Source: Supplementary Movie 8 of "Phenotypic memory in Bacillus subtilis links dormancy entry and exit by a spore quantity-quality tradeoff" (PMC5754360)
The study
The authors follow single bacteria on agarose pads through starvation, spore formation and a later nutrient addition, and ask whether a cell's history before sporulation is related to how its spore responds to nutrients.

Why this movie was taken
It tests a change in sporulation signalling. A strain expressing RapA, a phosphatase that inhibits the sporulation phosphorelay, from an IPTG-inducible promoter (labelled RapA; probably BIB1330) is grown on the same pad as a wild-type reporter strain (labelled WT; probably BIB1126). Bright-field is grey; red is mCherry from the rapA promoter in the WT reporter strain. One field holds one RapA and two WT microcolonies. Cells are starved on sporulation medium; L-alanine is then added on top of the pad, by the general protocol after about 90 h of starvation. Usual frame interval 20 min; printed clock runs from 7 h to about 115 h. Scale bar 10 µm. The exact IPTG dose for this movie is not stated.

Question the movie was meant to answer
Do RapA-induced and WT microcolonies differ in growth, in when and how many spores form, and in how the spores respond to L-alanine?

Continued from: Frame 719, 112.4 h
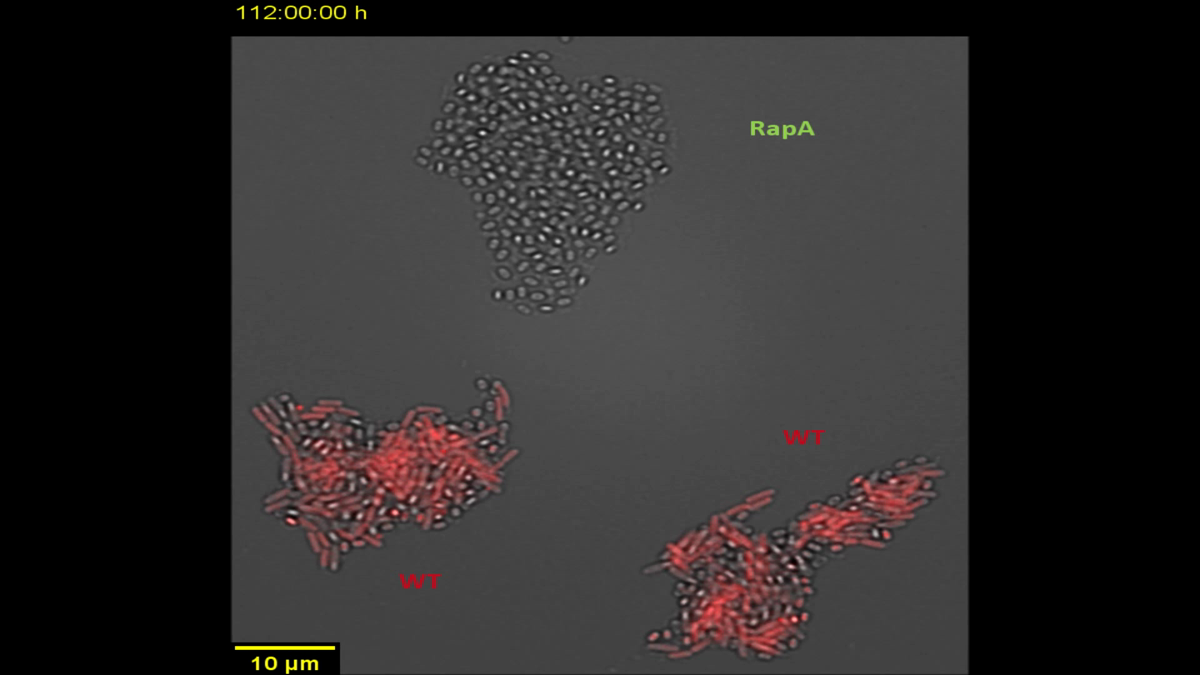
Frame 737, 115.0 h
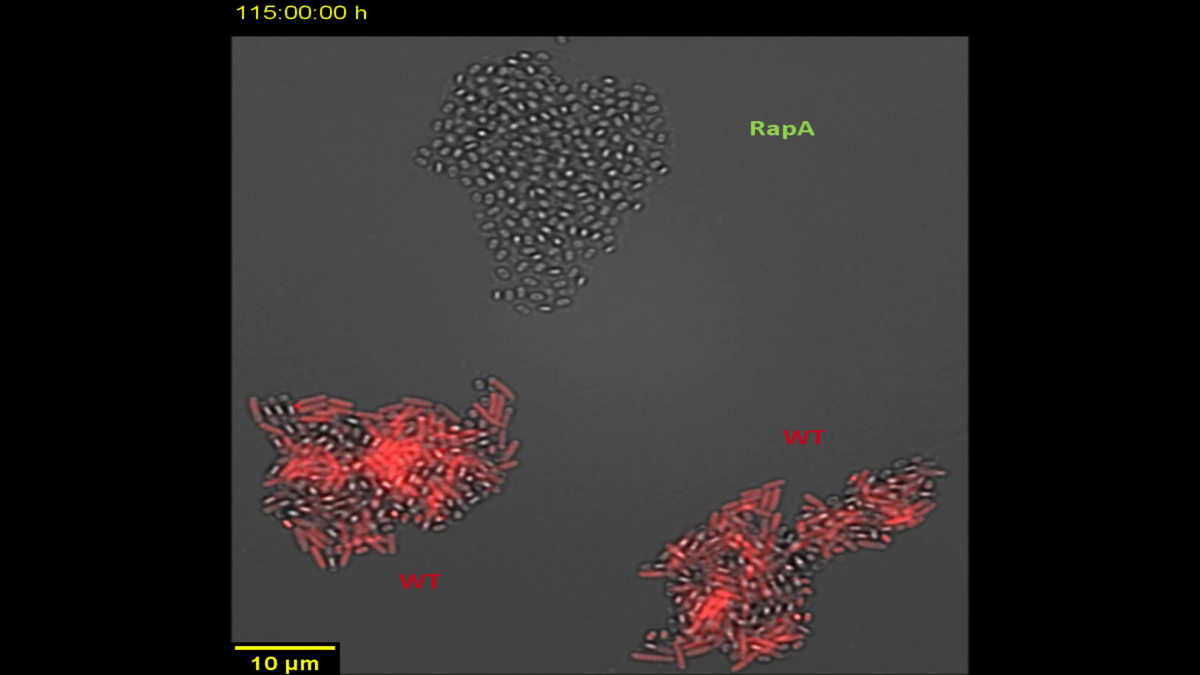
Revived WT cells are now sporulating a second time, while others keep growing and dividing. In the less elongated microcolony, the paler of the two parallel rods at its lower edge develops a bright, dark-rimmed forespore by about 113:00 h, while its more strongly mCherry-marked partner does not. Most rods in the row at the upper left edge now hold one too. Low-mCherry areas of both microcolonies fill with such bodies, which persist. As in the first round, low rapA promoter output accompanies earlier commitment. L-alanine therefore sustained only a few generations before these cells gave up growth.

The chain above the long-armed microcolony broadens into a bundle of parallel rods by 115:00 h, rods extend from its lower tip, and more line the upper edge of the other colony, mostly without forespores. rapA promoter output keeps rising, most steeply in that colony's crowded centre from 113:00 h, where stacking may add signal.

RapA spores still form no rods about 23 h after the addition, although many had germinated. Induced RapA thus yielded more but later spores that, within this movie, germinate without growing out. One RapA microcolony cannot separate late sporulation from crowding or strain effects.

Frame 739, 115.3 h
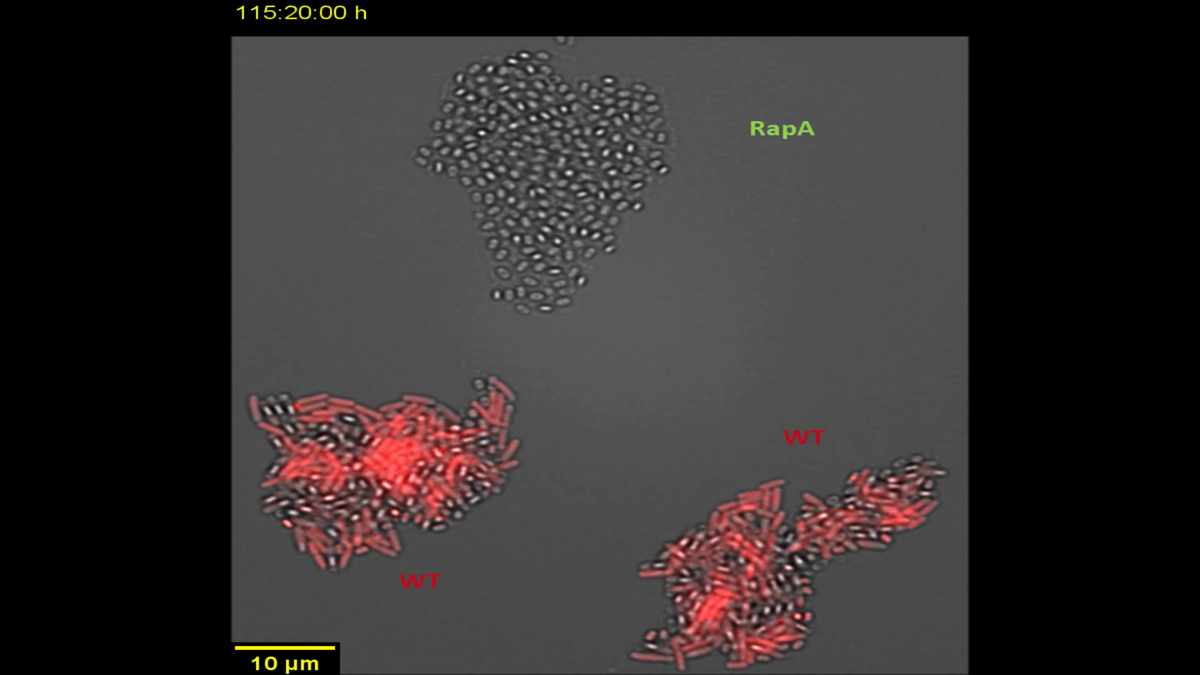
Revived WT cells change only slightly in these last 20 minutes, so any growth now is slow. Along the lower edge of the less elongated microcolony, a few rods splay a little further outward, and at the base of the long-armed one a rod swings round to lie along the margin. This fits mild pressure from neighbours still elongating, but neither outline clearly advances. rapA promoter output stays high and patchy; the whole final frame is displayed brighter, so its slightly stronger centre is not evidence of new expression.

The new forespores stay refractile and in place, in the upper-left row of rods, in the paler rod at the lower edge and through the low-mCherry areas. The second round of sporulation is therefore under way when the movie ends, alongside rods that have not committed; leftover spores may still account for individual bodies in the crowded parts.

RapA spores, grey or bright, do not change and form no rods. The movie therefore ends with their outgrowth unachieved, without telling us whether it is blocked or just very late.

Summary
*Bacillus subtilis* commits to sporulation when phosphate passed along the phosphorelay raises Spo0A~P; RapA drains that relay at Spo0F~P. All three microcolonies began as about a dozen rods at 7:00 h and nearly quadrupled in area by 10:40 h. WT cells switched on the rapA promoter unevenly from about 07:40 h. Low-mCherry WT cells held the first forespores by about 11:40 h, and the main WT wave ran from about 13:20 to 21:20 h. High-mCherry cells mostly sporulated later, some after 60 h, and left marked spores; a few vanished. RapA cells formed clear forespores only from about 15:40 h, kept expanding slowly to about 28 h, and their spores were mostly free by 61:00 h. Spores then stayed dormant to 91:20 h. After L-alanine, WT spores began greying by 92:00 h; germination levelled off by about 98:00 h at roughly four-fifths of WT but half of RapA spores. WT rods emerged from about 100:00 h, divided, and some formed new forespores from about 111:00 h; RapA spores formed no rods by 115:20 h.

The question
The movie answers this partly. Early growth rate is similar, but WT microcolonies stop expanding by about 15:00 h while the RapA one gains roughly another third to 28 h. Sporulation timing differs clearly: half of the eventual refractile spores are present by about 18-19 h in WT but only about 36 h in RapA. By 76:40 h the RapA microcolony holds about 200 refractile spores against about 70 in each WT one, from only slightly more starting area, so delay probably allowed extra divisions. Other Rap phosphatases that delay sporulation also raise yield and lower revival on L-alanine (PMC7784978). Germination is slower and less complete in RapA. Outgrowth differs most: many rods at 108:00 h in WT, none in RapA. One RapA microcolony, with more spores sharing L-alanine, cannot separate sporulation timing from crowding or strain effects, nor delay from permanent failure.

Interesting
Germination and outgrowth come apart. Many RapA spores stay grey and rod-free for about 20 h, suggesting that alanine triggers rehydration but stored enzymes or reserves limit growth. Alanine dehydrogenase, reported to be a limited resource diluted by divisions before sporulation (PMC7784978), is the leading candidate. I am confident of the stall, not its cause. Test: add rich medium, or raise alanine dehydrogenase during sporulation, with spore numbers matched.

Late, high-rapA WT cells leave spores that keep mCherry for tens of hours, so dormancy preserves a trace of promoter history. Marked spores germinate later at first and mostly fail to grow out by 108:00 h, but some unmarked ones also stall, so sporulation time may predict better than mCherry. I am fairly sure of the tendency. Test: track single lineages and compare both predictors, including in a rapA deletion.

Revived WT cells rebuild rapA promoter output, and within hours some new rods form forespores. In one pair of neighbouring rods, the paler one sporulates while its brighter partner does not, repeating the first round's link between low promoter output and early commitment. I am fairly confident of the second sporulation, less so that RapA sets the choice. Test: follow sister pairs with a forespore-specific reporter after L-alanine, with and without rapA.

